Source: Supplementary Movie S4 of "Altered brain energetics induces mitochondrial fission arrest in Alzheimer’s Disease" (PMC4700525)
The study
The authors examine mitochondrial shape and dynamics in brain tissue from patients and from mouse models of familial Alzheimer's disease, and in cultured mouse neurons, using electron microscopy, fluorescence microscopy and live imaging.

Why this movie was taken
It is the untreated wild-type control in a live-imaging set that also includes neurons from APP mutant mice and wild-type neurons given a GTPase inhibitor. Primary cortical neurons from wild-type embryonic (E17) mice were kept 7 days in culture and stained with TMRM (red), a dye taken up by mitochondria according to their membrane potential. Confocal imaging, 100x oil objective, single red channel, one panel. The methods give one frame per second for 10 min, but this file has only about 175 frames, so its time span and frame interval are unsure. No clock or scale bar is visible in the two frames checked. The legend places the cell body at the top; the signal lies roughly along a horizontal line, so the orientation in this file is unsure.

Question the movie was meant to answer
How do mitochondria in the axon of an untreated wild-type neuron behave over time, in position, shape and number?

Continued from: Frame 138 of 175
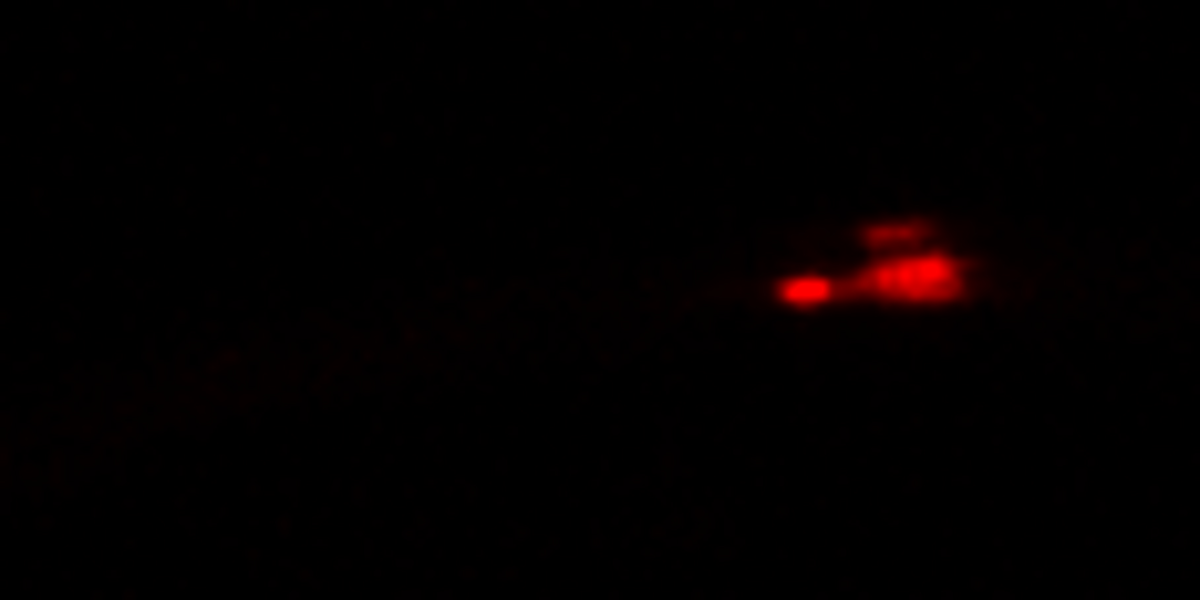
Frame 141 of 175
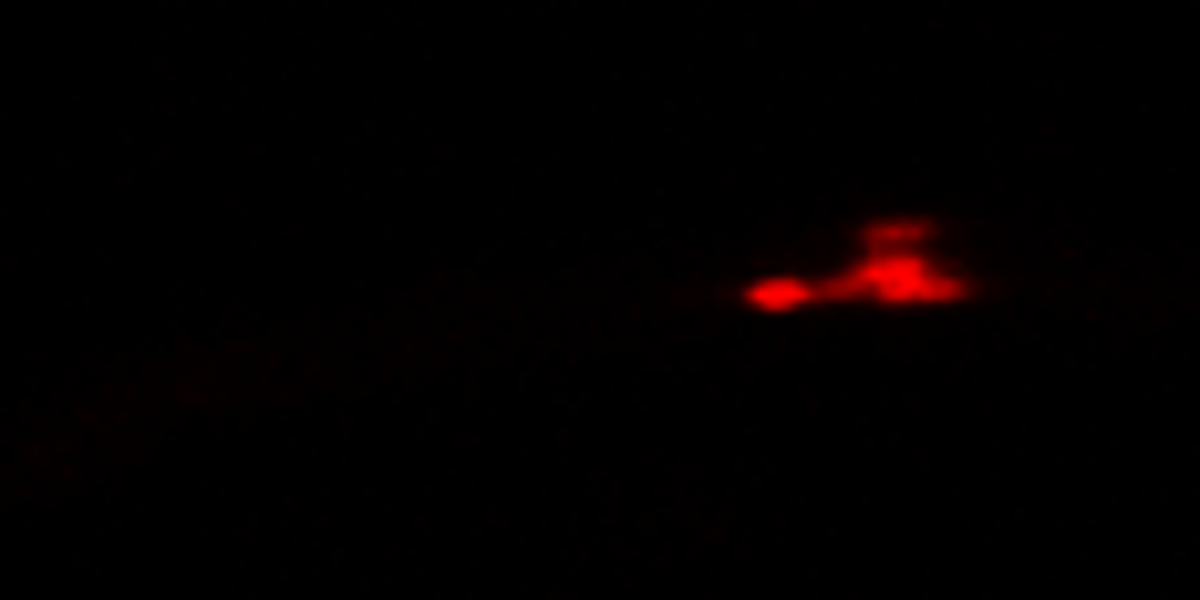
The moving mitochondrion keeps being pulled outward, and the nearer parked one now shifts with it, which suggests that the two are mechanically coupled. The bulbous front advances on every frame, by about 30% of the parked rod's original length in all. Over the same frames the parked rod's far end retreats in that direction by roughly a quarter of its length, while its other end shifts less. The strip beside it, presumed to be the runner's rear, stays in place and now protrudes alone. The second parked mitochondrion does not follow, so drift of the axon is unlikely.

The neck regains TMRM signal and slopes up toward the parked rod. The bulb may therefore be tethered or fused to that rod, weakening the earlier view that it leaves without dragging its neighbour. Independent motor movement of the parked rod or changing overlap could look the same. The persisting neck still gives no evidence of fission, and all parts remain polarized.

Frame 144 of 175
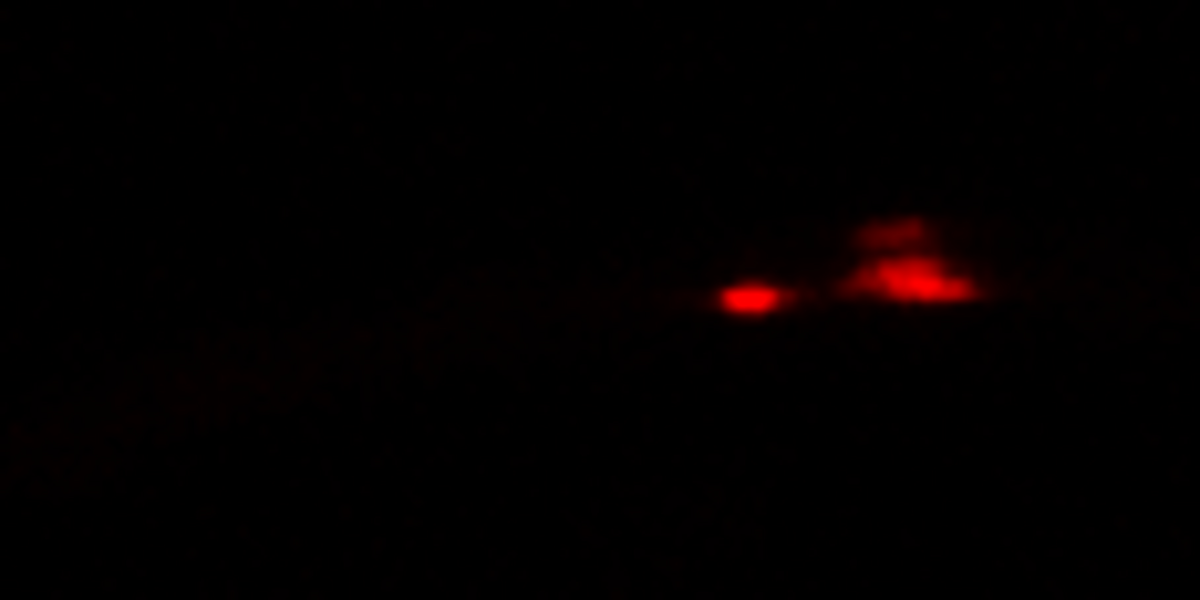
The travelling mitochondrion appears to break free from the parked pair, the strongest sign of fission so far. Its bulb first creeps forward by about a tenth of its own length per frame while the neck persists and the nearer parked rod is drawn further toward it. At frame 144 the neck's TMRM signal disappears, the bulb jumps about a quarter of its length, and the rod's far end springs back by roughly a third of a bulb length. Opposite movements at the moment of separation suggest that a tensed link gave way, supporting the mechanical coupling suspected at frame 141.

Motor pulling probably thinned the neck, and Drp1 may then have cut it, though Drp1 is not labelled. A faint tail trails the bulb, and this neck has faded and returned before, so an invisibly thin tubule or two linked organelles separating remain possible. Bulb and parked rod both stay polarized, so any cut membranes probably resealed without lasting collapse of potential. The second parked mitochondrion dims but stays put, so axon drift is unlikely.

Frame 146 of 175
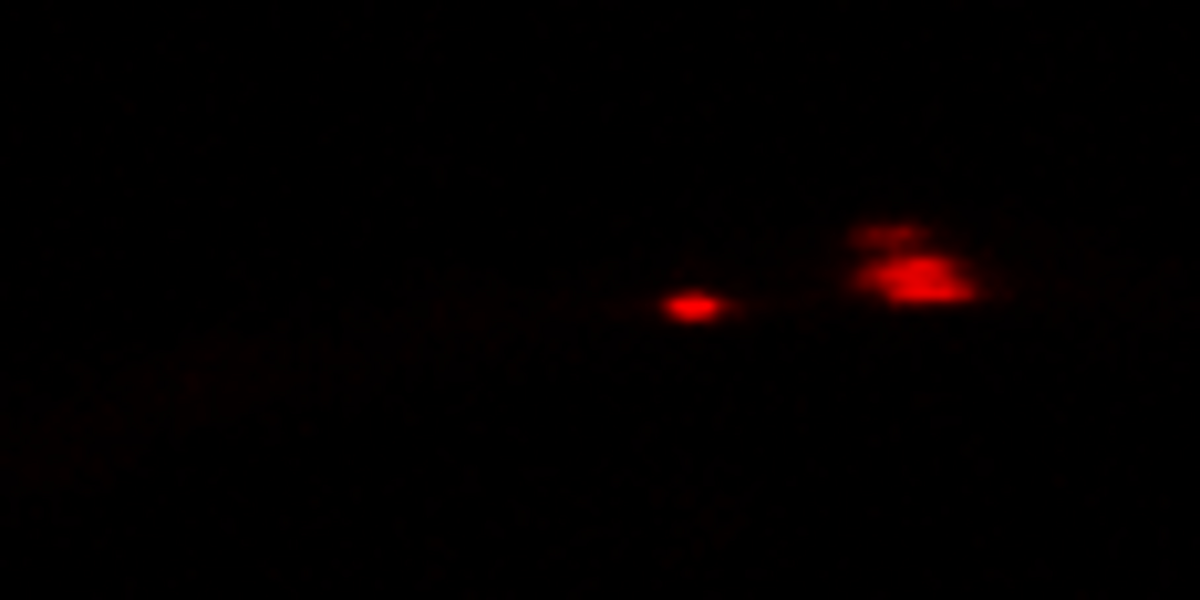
The freed bulbous mitochondrion now runs quickly away from the parked pair, as expected if its motors are no longer pulling against a tether. It covers about 40% of its own length by frame 145 and nearly 60% more by 146, against roughly a tenth per frame while the neck persisted. It keeps its compact shape, so it is carried whole rather than stretched.

The gap more than doubles with no neck in it, only a faint tail close behind the bulb. The nearer parked rod eases back a little further, by up to a fifth of a bulb length, while the strip beside it, presumably the runner's old rear, stays put. Fission into a mobile and a stationary daughter is therefore more likely, though a tubule too thin to see, or two linked organelles separating, cannot be excluded.

The bulb and the parked group keep strong TMRM signal, so both sides of the break remain polarized. The second parked mitochondrion stays dim and in place.

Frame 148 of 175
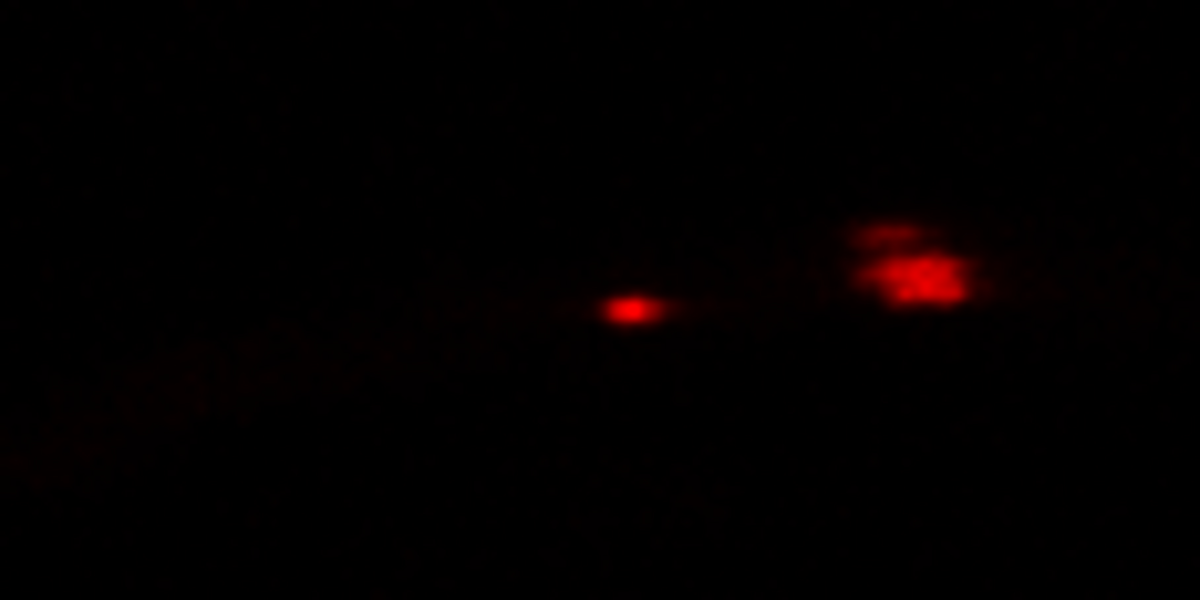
The freed bulbous mitochondrion keeps running away from the parked group without a pause or reversal, so its motors still grip the microtubule. It advances by about 40% of its own length by frame 147 and 60% more by 148, much the same pace as just after release. A sustained run in one direction fits one motor type being in control, but kinesin and dynein still cannot be told apart.

No neck reappears as the gap widens by roughly half; only a short, faint tail follows the bulb. A hidden tubule would have to stretch further without slowing the bulb or dragging the parked rod, so a complete separation is now more likely, by fission or by two linked organelles parting.

The nearer parked rod and the strip beside it blend more by frame 148, and their far ends draw level. This could be slight relaxation or changing overlap, and does not show fusion. Bulb and parked group stay TMRM-positive, with the second parked mitochondrion still dim and in place.

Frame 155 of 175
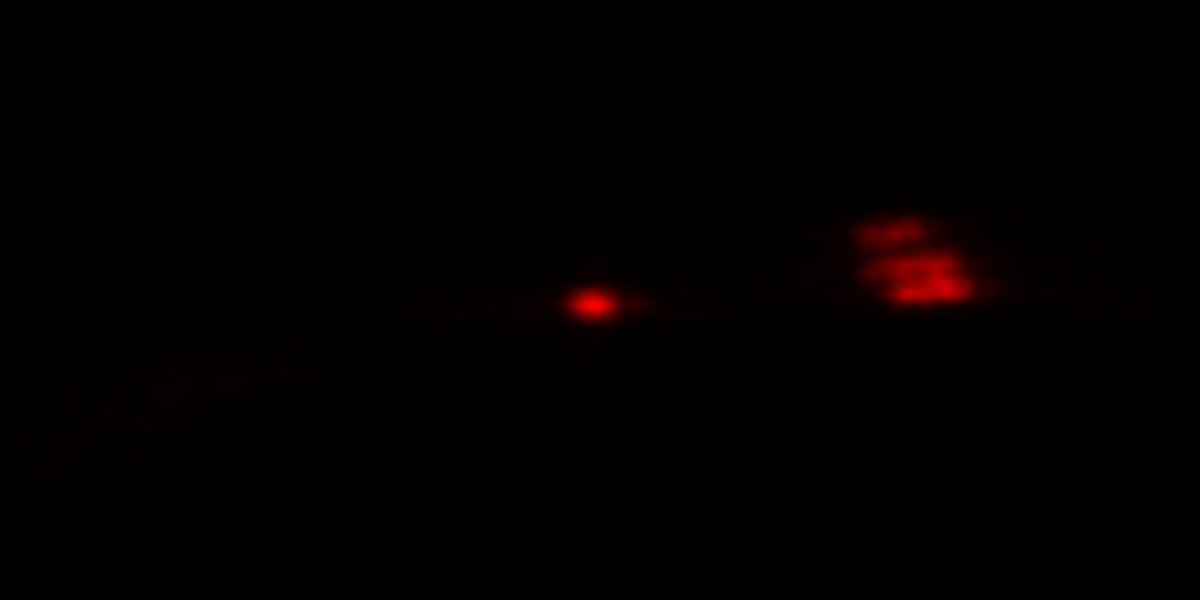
The freed bulbous mitochondrion switches from a steady run to stop-and-go travel, so its motors no longer pull without opposition. It advances by about half its own length at frame 149, loses nearly all of that at 150, slips back slightly more by 151 and waits through 153. It then runs outward again, reaching a net gain of roughly two-thirds of its length by frame 155. Both motor types are probably attached and competing, or the motors briefly lost grip. The sustained single-motor control suggested at frame 148 was short-lived.

Recoil on a hidden tubule could also pull it back, but no neck appears and the parked rod shows no matching displacement, so the separation still looks complete. Only a faint tail trails the bulb.

A dim line again divides the nearer parked rod from the strip beside it, so their blending at frame 148 was probably overlap, not fusion. All three parked structures hold their positions and retain TMRM, as does the bulb.

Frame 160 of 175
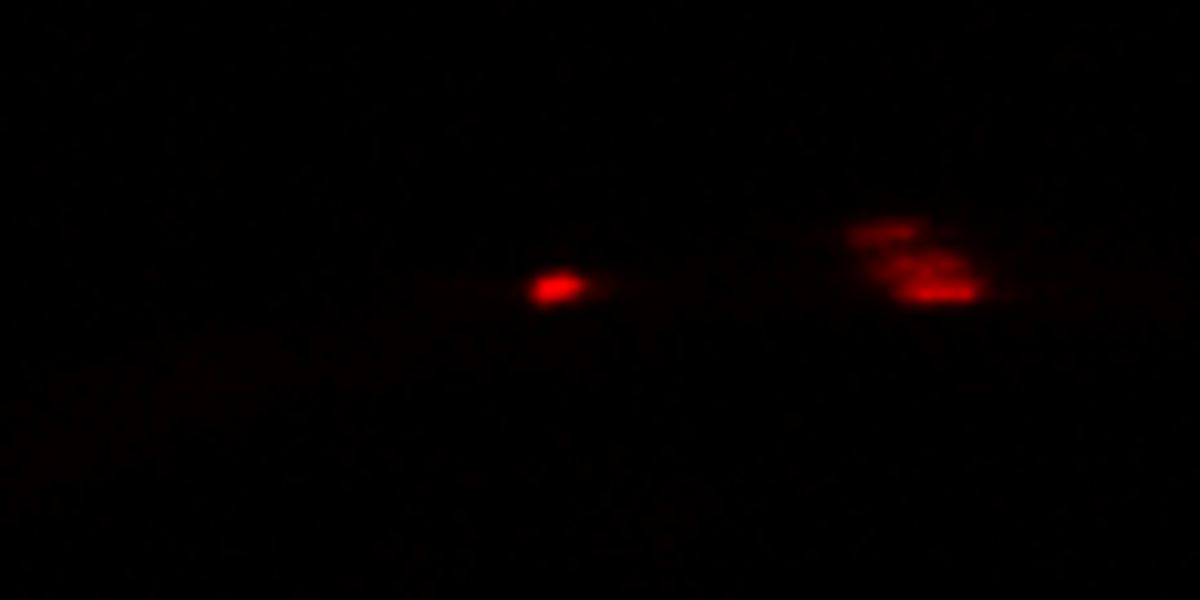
The freed bulbous mitochondrion keeps travelling away from the parked group but slows, so its motors still pull with changing strength or with more load. It covers about a quarter of its own length per frame up to frame 157, then only about another fifth by frame 160, with no reversal.

Its path also bends. Between frames 156 and 157 it shifts sideways by about a fifth of its length, and its long axis tilts and stays tilted. The parked mitochondria do not share this shift, so it is not drift of the axon. The bulb probably followed a curved microtubule, changed tracks or skirted an obstacle, which could also explain the slowing; none of these is visible here.

No neck returns, which still fits complete separation. The bulb remains strongly TMRM-positive. The nearer parked rod looks fainter and patchier than the strip beside it, within its earlier flicker, and all three parked structures only jitter, consistent with anchoring.

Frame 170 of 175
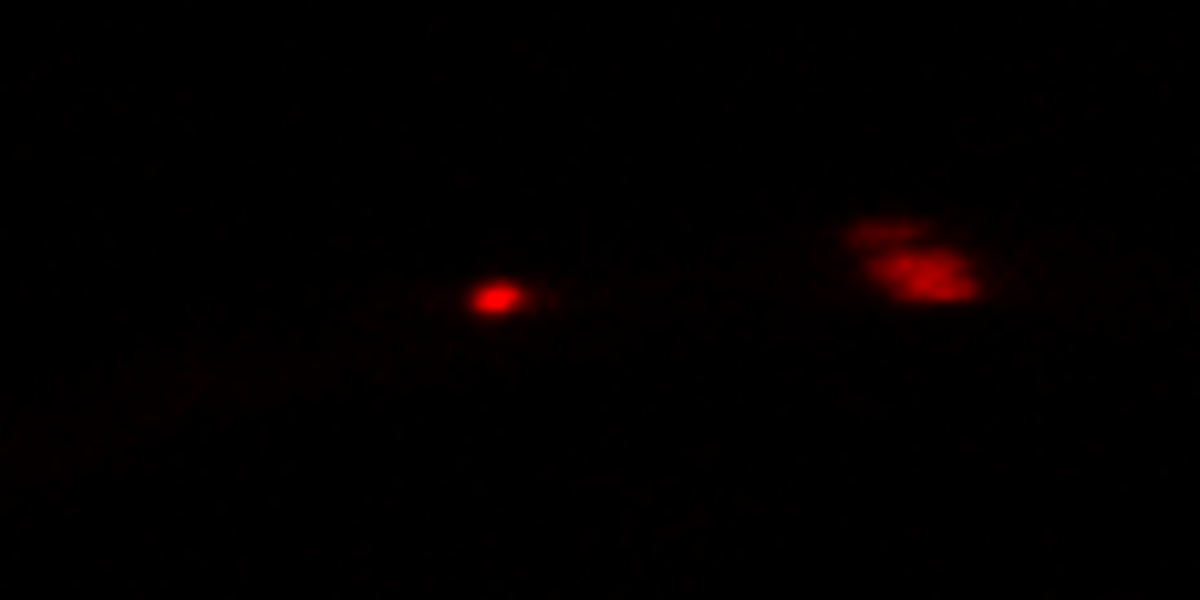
The freed bulbous mitochondrion comes to a complete stop and then runs again, so its slowing by frame 160 was the start of a pause. It only jitters through frame 167 and edges forward at 168, barely beyond that jitter. By frame 170 it has covered about one of its own lengths, among its fastest travel. Probably its motors lost grip, were balanced by opposing motors or met an obstacle, then re-engaged; brief docking is also possible.

The run carries it sideways by about a fifth of its length, but in the opposite sense to its sidestep at frames 156–157, undoing most of that shift, while the parked group stays put. A winding microtubule, a switch between neighbouring tracks, or a detour round an unseen obstacle where it had paused would fit. The bulb is carried whole, with strong TMRM and only a faint trace behind it. No neck returns and the parked rods do not follow, so the separation still holds.

The nearer parked rod and the strip beside it blend and partly separate repeatedly, consistent with close apposition, not stable fusion. The second parked mitochondrion remains dim but polarized.

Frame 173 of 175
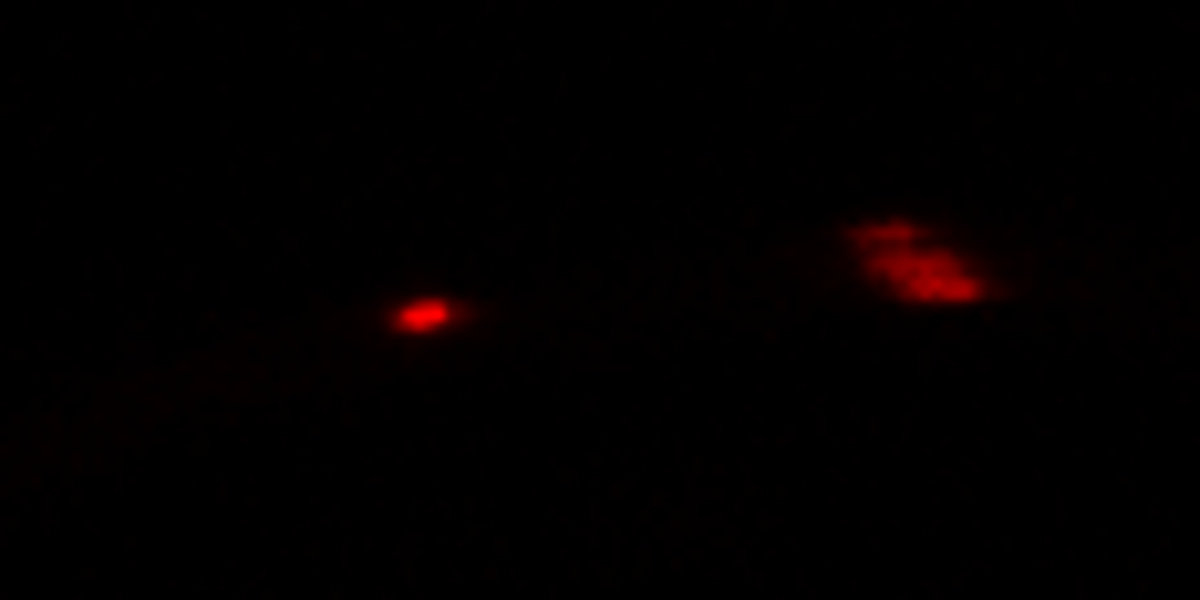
The freed bulbous mitochondrion continues the run it restarted at frame 168, now at an even pace, so its motors probably pull with little opposition. It covers nearly half its own length in each frame, about 1.4 lengths in all, with no pause or reversal. This matches its speed just after release, so the stop before frame 168 did not leave it slower.

It also keeps moving sideways, by about a third of its length, and its slightly elongated body tilts along this oblique path. That fits an organelle following a microtubule that runs at an angle or curves with the axon, rather than a single sidestep around an obstacle. Its TMRM stays strong, with only a faint trace behind it.

The parked group stays in place, so no tether is evident. A dim line separates the nearer parked rod from the strip beside it at frame 171, and they blend again by 173, again consistent with close apposition. The bulb is nearing the edge of the field, so its disappearance there would not mean loss of the organelle.

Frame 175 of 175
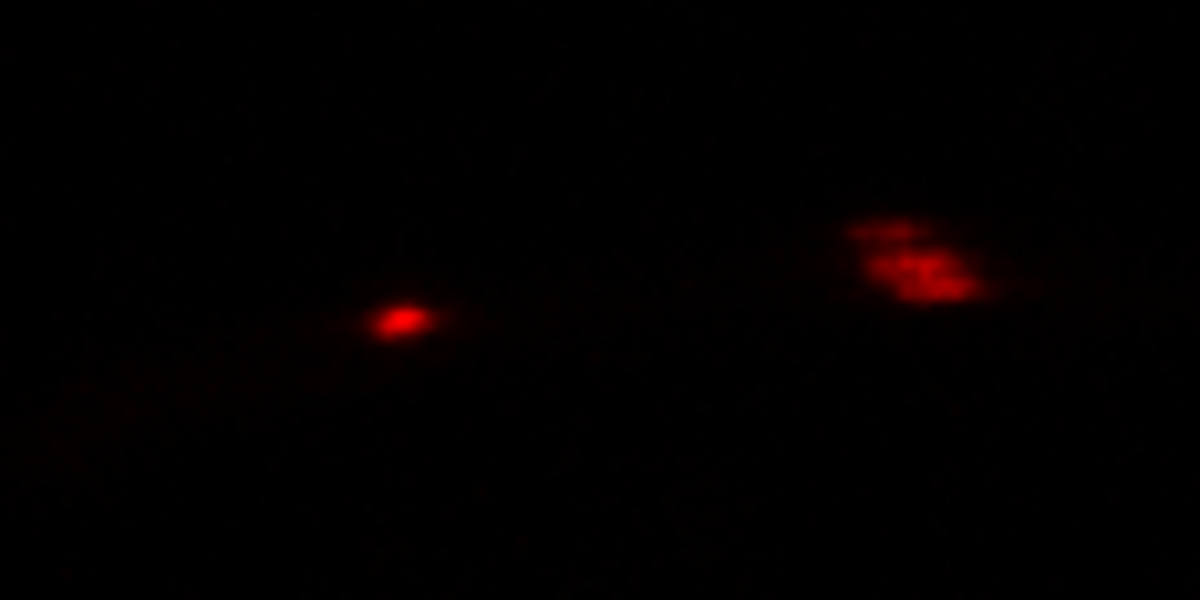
The freed mitochondrion slows again as the recording ends, so its even run was another burst in stop-and-go transport. It advances by about 30% of its length by frame 174 but only about another tenth by 175, near its jitter, still drifting slightly sideways. Its motors may be losing grip or meeting opposition or an obstacle; two frames cannot show whether it is docking.

The parked structures stay in place. The nearer rod dims at frame 174, leaving the adjoining strip as the brighter of the two, then brightens again at 175. No gap opens between them, so this pair of frames cannot tell close apposition from contact.

Overall, this wild-type axon shows one intermittently motile mitochondrion passing two long-parked ones. One pulled-out neck probably ended in fission, giving a mobile bulb and a stationary strip, though two linked organelles parting remains possible. No stable fusion is shown. All parts retain TMRM, so they remain polarized, but this single stretch cannot establish typical rates.

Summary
Mitochondria supply the axon with ATP and buffer calcium. Motors carry some along microtubules while anchors hold others in place. TMRM shows that three polarized mitochondria are present at frame 1. Two stay parked throughout, apart from small shifts. The third steps inward (frames 5–8), runs to the pair (27–38), and slides along the nearer one with pauses and slips (38–76). It then stalls until about frame 129, with one brief lunge and return near frame 108. At frame 130 it resumes as a whole organelle, front and rear both advancing about half a parked-rod length by 133. From then to 138 its bulbous front pulls away while its presumed rear stays behind, joined by a thin neck. At frame 144 the neck vanishes, the bulb jumps forward and the nearer parked rod springs back. The bulb then travels in bursts to frame 175, once reversing and twice shifting sideways in opposite senses. Motor grip, opposing motors and anchoring probably explain this, but none is labelled. The shared dimming at frame 131 was most likely defocus. The frame interval is uncertain, so no speeds in real units can be given.

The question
The movie answers this partly. Position is clear: two mitochondria stay put (compare frames 1 and 175), while one moves intermittently (27–76, 130–175). Its net travel is in one direction, but whether that is toward or away from the cell body is unknown. Shape is fairly clear: the parked rods stay roughly rod-shaped, while the traveller stretches and leaves as a compact bulb (138–148). Number is less certain: three probably become four by fission at frame 144. The bulb and the strip left behind together are about as long as the traveller was, which fits division, though two linked organelles may have parted. No stable fusion is shown, but close overlap hides brief fusion. All remain polarized. One stretch of axon cannot give typical rates or a comparison with mutant or inhibitor-treated neurons.

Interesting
First, the nearer parked rod is drawn toward the departing bulb (138–143), recoils when the neck disappears and is back at its earlier position by about frame 151, while the second parked rod does not move. Mitochondria may be mechanically coupled, and motor tension may help division; in cultured cell lines, pulling on mitochondria with recruited kinesin drives tubules that are cut with Drp1 (PMC10998583). Confidence is moderate for coupling and low for tension causing fission here. Imaging Drp1 and an outer-membrane marker at super-resolution, with motors or Drp1 inhibited, would test this.

Second, the traveller stalls for about 50 frames beside a parked mitochondrion and later seems to leave a piece there. This could reflect a docking site, crowding or transient fusion. The stall is clear, its cause is not. Photoactivatable matrix GFP would reveal content exchange; syntaphilin, ER and calcium markers would test docking.

Third, the nearer parked rod dims within one frame at 27, falls further and recovers by 38, while its neighbour at first changes little, perhaps a brief individual depolarization. Confidence is low, because a focus shift could do the same. TMRM with a potential-independent matrix marker, in fast z-stacks, would distinguish them.

